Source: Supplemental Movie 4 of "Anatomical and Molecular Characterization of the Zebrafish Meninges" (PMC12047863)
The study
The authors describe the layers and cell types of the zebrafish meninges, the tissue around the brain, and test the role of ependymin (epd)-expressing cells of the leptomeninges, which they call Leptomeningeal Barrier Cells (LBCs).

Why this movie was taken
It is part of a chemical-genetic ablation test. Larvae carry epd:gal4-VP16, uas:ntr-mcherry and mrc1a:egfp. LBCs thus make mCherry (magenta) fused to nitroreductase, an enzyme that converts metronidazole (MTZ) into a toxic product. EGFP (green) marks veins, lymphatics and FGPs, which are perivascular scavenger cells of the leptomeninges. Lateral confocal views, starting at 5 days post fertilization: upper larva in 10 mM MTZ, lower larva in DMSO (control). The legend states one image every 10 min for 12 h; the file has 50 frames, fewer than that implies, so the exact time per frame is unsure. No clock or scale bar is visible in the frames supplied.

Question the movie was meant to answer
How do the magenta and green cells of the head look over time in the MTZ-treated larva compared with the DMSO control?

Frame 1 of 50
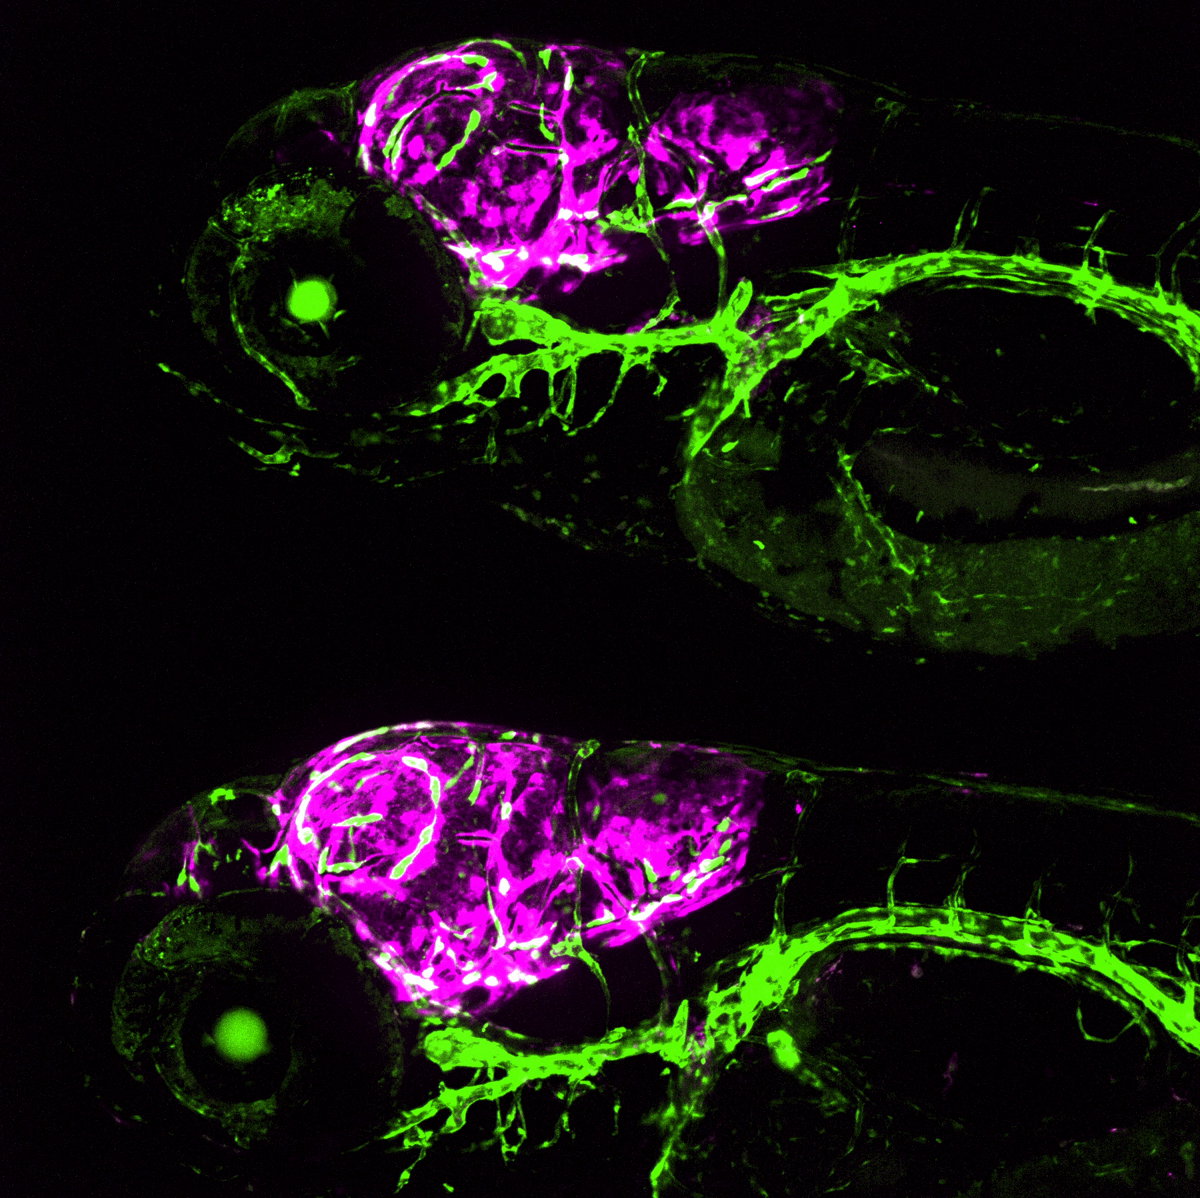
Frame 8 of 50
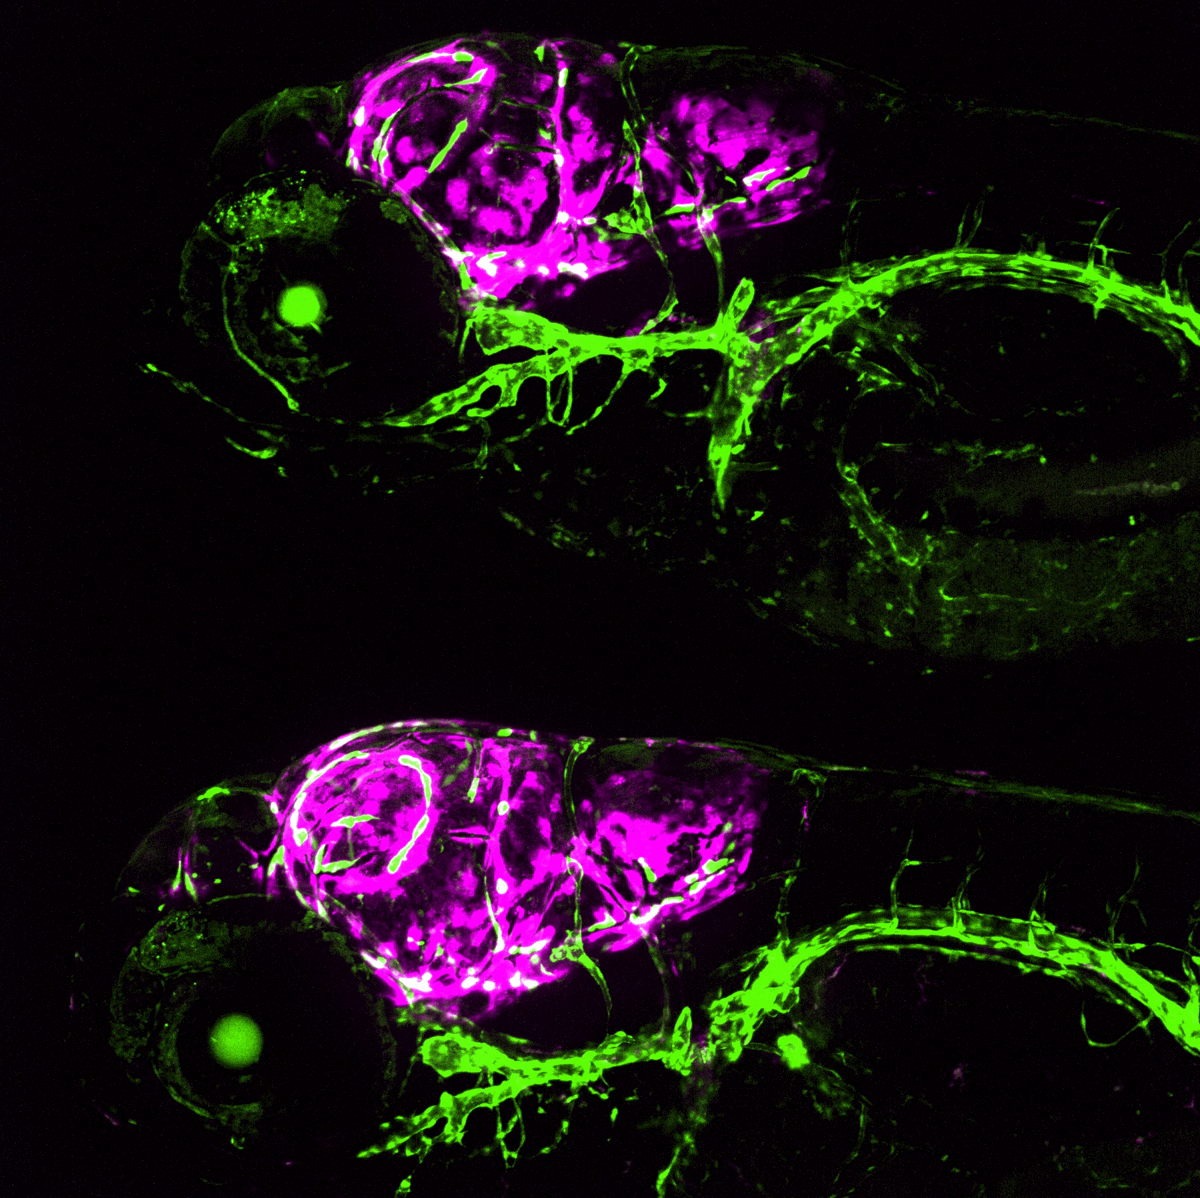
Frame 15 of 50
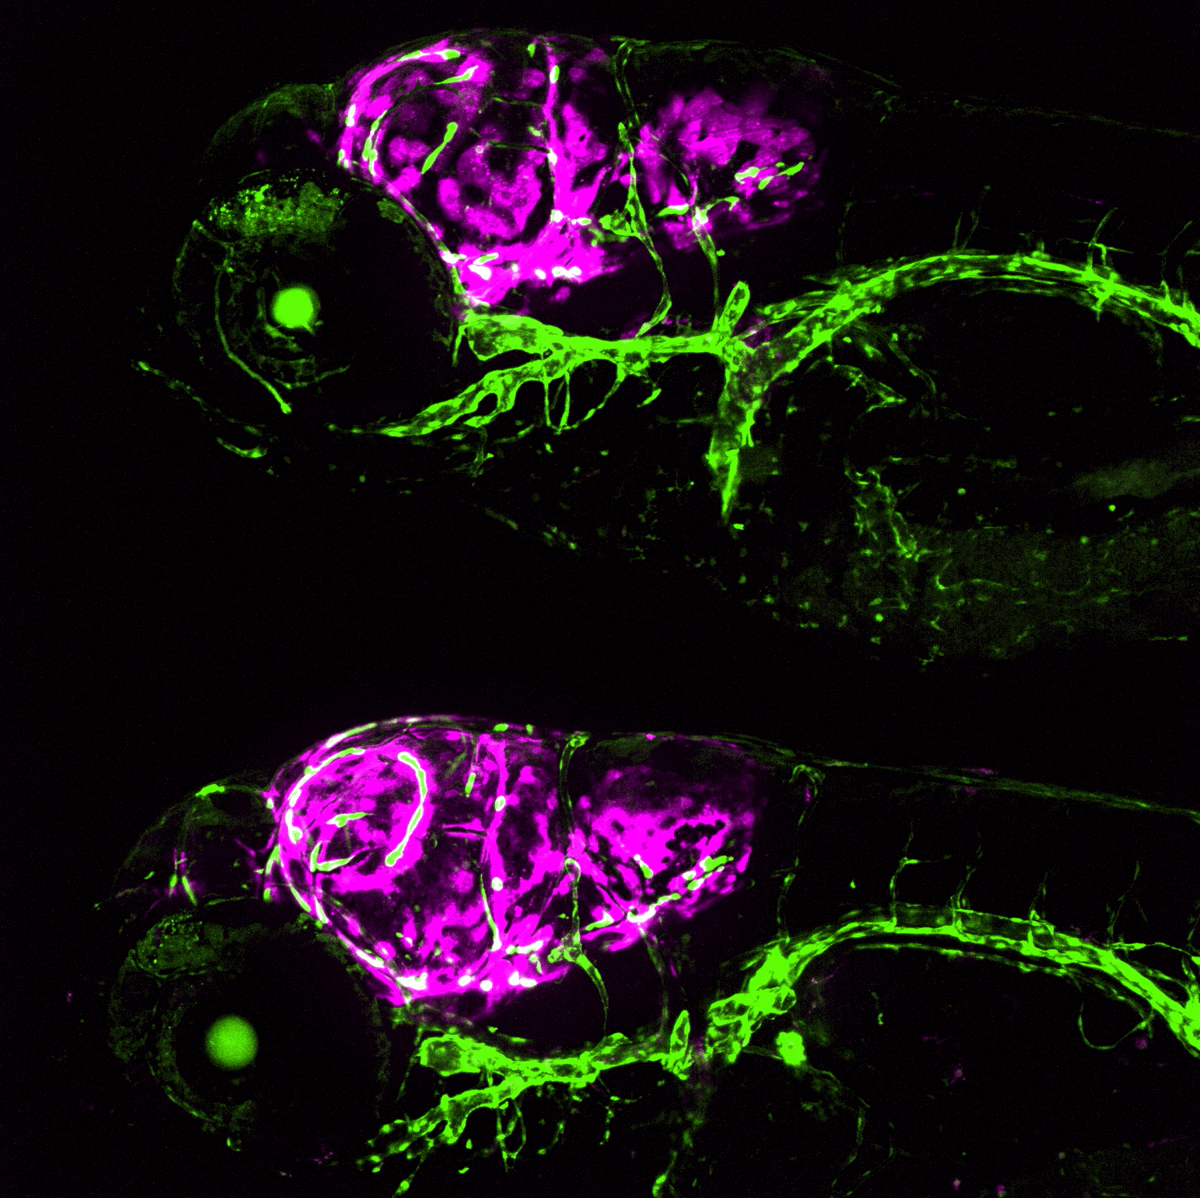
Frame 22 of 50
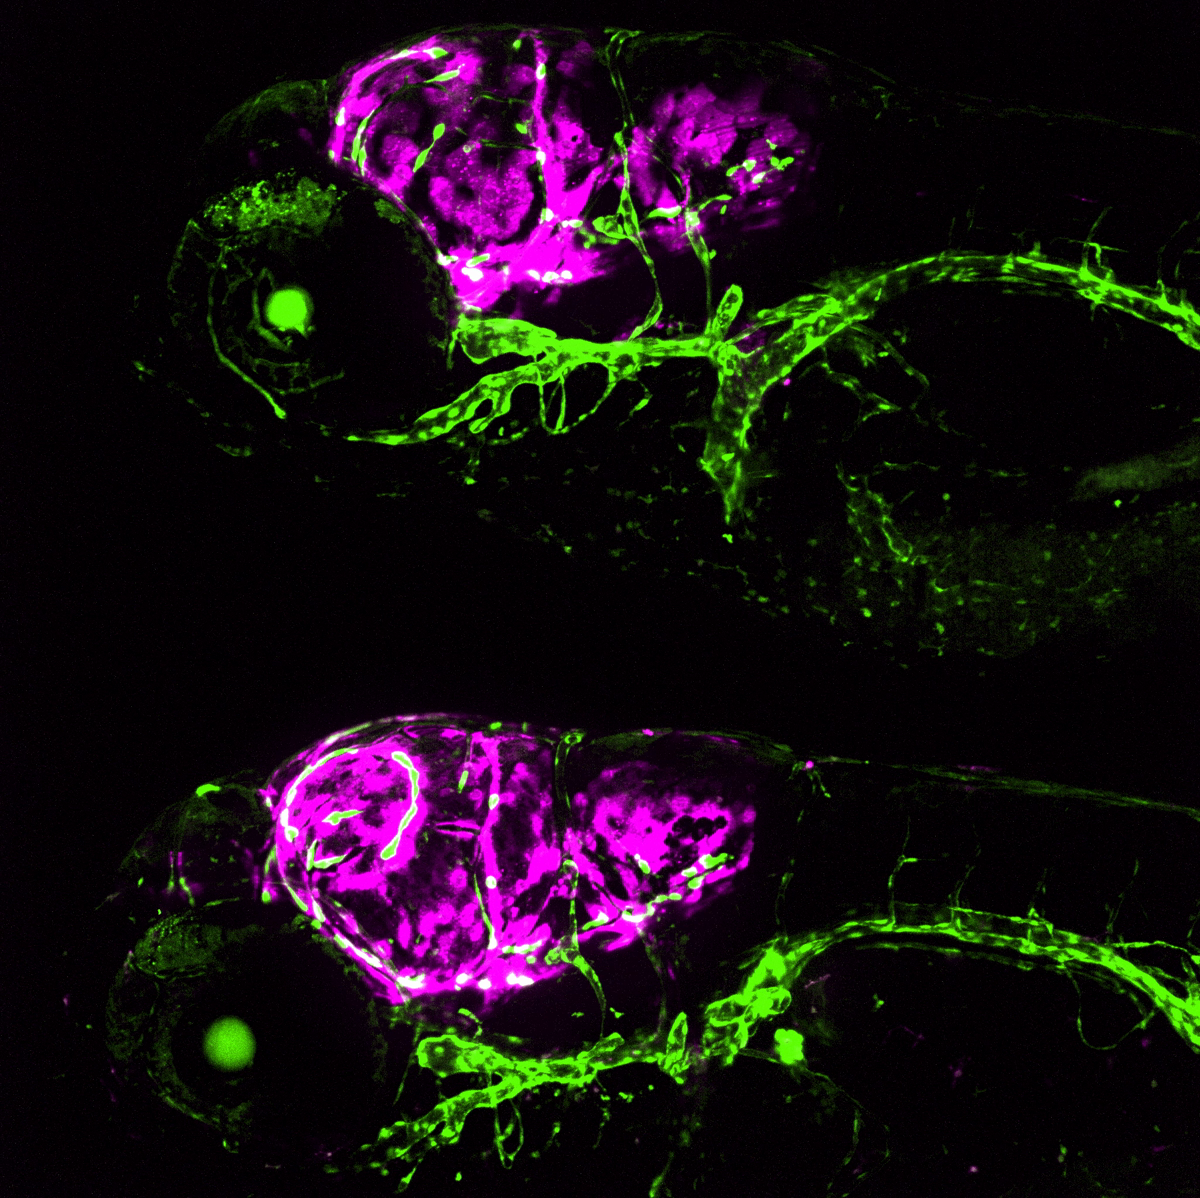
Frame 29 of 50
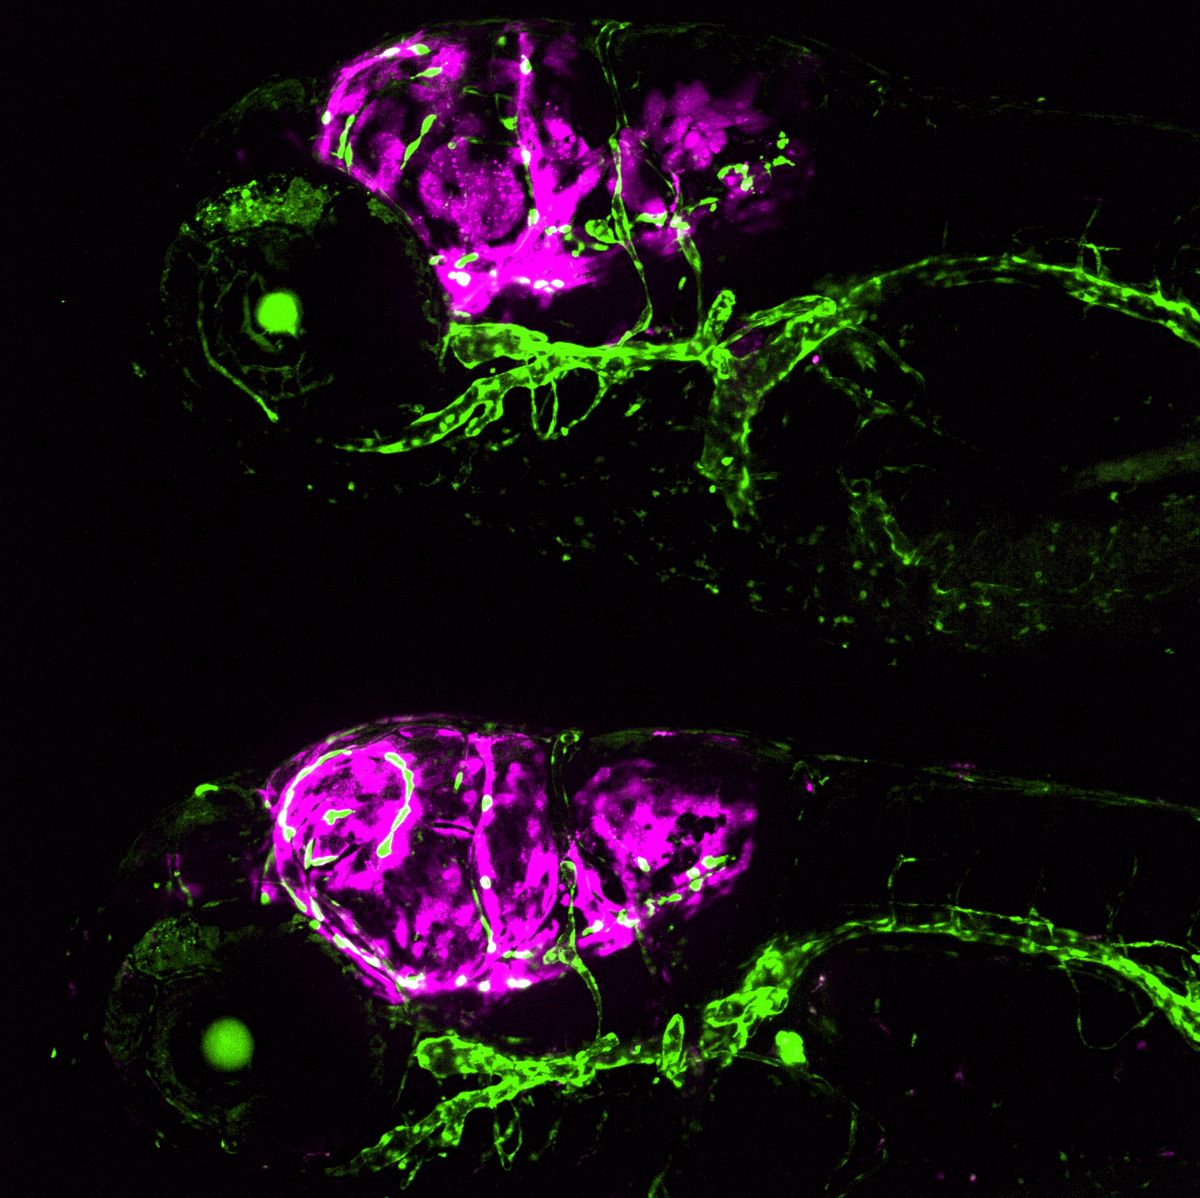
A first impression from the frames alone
Probable FGPs shorten and lobe while most LBC mCherry is still present. Frames: long EGFP straps become notched, then turn into a row of rounder bodies, while the neighbouring LBC sheet is blurred but still bright. The control row beads only slightly. Known: in another epd-nitroreductase line, FGPs (muLECs) collapse from strips to ovals. Inference: FGPs may sense an early LBC change, such as lost contact, altered matrix or a lost secreted factor, before LBCs are cleared. LBC dysfunction, not just absence, could then be the trigger. MTZ toxicity, a bystander metabolite and tilt remain open.

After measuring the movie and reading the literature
Brain-surface scavenger cells round up as neighbours die
In one drug-treated fish larva, two strap-shaped scavenger profiles on the hindbrain pinch into rounder lobes while the brain-covering cells beside them are still visible but already changing shape, a rounding response published before for the same kind of experiment.

What decides the first reader's idea cannot be tested here. There is no LBC death marker, no timed drug-only larva, no depth and only one larva per condition. What can be checked is shape.

The shape change is real in 2 of 2 hindbrain straps of the MTZ larva. These are probable FGPs by reporter, position and form. The lower one stays 57-60 px long to frame 14 with notches from about frame 9, draws out to a thread, and forms two lobes by frames 15-17. The upper keeps its length and aspect ratio to frame 20, then divides at 21. One cell pinching or two touching cells parting cannot be told apart in a projection. Small round bodies follow by frames 42-50.

LBC mCherry is indeed present then. The dorsal sheet holds its mean to frame 17. But LBCs already look different by frames 5-9, fibres giving way to smooth sheets, then round cells with puncta. So the movie shows no FGP change ahead of LBC change. Signal loss in the ventral fibres is not a usable clock, because the DMSO larva loses a similar fraction.

Two results go against a simple local-support reading. In the same MTZ larva 3 of 3 long tectal straps remain elongated at frame 24, although LBCs near them are altered and the posterior strap sits in an area poor in LBC signal. And DMSO FGPs also shorten and bead, less strongly. The tectal straps do argue against a uniform drug effect at that time.

The paper gives the missing drug control at the endpoint: GFP-only larvae in MTZ keep FGPs and NTR larvae lose or misplace them. In adults it reports FGPs that are less spindle-like, rounded, blebbing and full of LBC debris, while Supp. Fig. 8 shows many debris-filled FGPs still elongated. The larval timing is not described.

The central result was published in He et al. 2024 (PMC11220022): after epd-cell ablation from 5 dpf, muLECs collapse from elongated strips to ovals, their number is kept, and they are TUNEL-negative. Under about 60% confidence I read the two hindbrain profiles as that known response. What is left as new is a rough order of events in two profiles, and the claim that LBC dysfunction rather than loss is the trigger is untested.

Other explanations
1. Early LBC dysfunction sensed by FGPs before LBC death, about 8%. For: dorsal sheet bright at frames 14-16. Against: no death marker, tectal straps persist beside altered LBCs.
2. Debris uptake swells and rounds FGPs, about 8%. For: adult FGPs hold mCherry vesicles; puncta near lobes by 18-24. Against: many debris-filled adult FGPs in Supp. Fig. 8 remain elongated.
3. Ordinary larval FGP remodelling, imaging stress or two touching cells parting, about 12%. For: DMSO FGPs shorten and bead too. Against: both hindbrain MTZ straps go further.
4. Bystander toxic product from LBCs, about 7%. Against: TUNEL-negative muLECs in the published ablation.
5. Direct MTZ effect, about 3%. Against: GFP-only MTZ endpoint and 3 of 3 tectal straps kept.
6. Tilt or focus alone, about 2%. For: larva drifts. Against: thread and separating lobes.

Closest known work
PMC11220022 (opened; its movie not viewed): epd-NTR larvae in 10 mM Mtz from 5 dpf, time-lapse 5 to 6.5 dpf, muLECs collapse from elongated strips to ovals along with ablation, number kept, TUNEL-negative, Mtz-only control. Same cells, drug, stage and shape change. Differs: other reporters, and the passages read do not order LBC and FGP events cell by cell.
PMC12047863 (source, opened): adult rounding, larval loss, endpoints only.
PMC13565364 (review, opened): no relevant passage found with the words searched.
PMC5423774, PMC6989586: abstracts only, no ablation of support cells.
Left as new: only a rough timing in two profiles of one larva.

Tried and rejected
Red channel for LBCs carries the green display colour, so blue was used. Fixed-window counts were noisy. Tracking from seeds jumped between objects for the upper strap, the control chain and later tectal frames. Overlap tracking from frame 3 picked up 17 MTZ and 7 DMSO profiles but includes vessels and merges, so only named isolated straps are counted, with no larva-wide rate. Pattern correlation decays in both larvae and both channels and gives no order. Control-chain shape table failed. My earlier claim that LBC dimming near the straps dates their damage is withdrawn because DMSO dims similarly, as is the claim that the posterior tectal strap is spared because its LBCs persist.

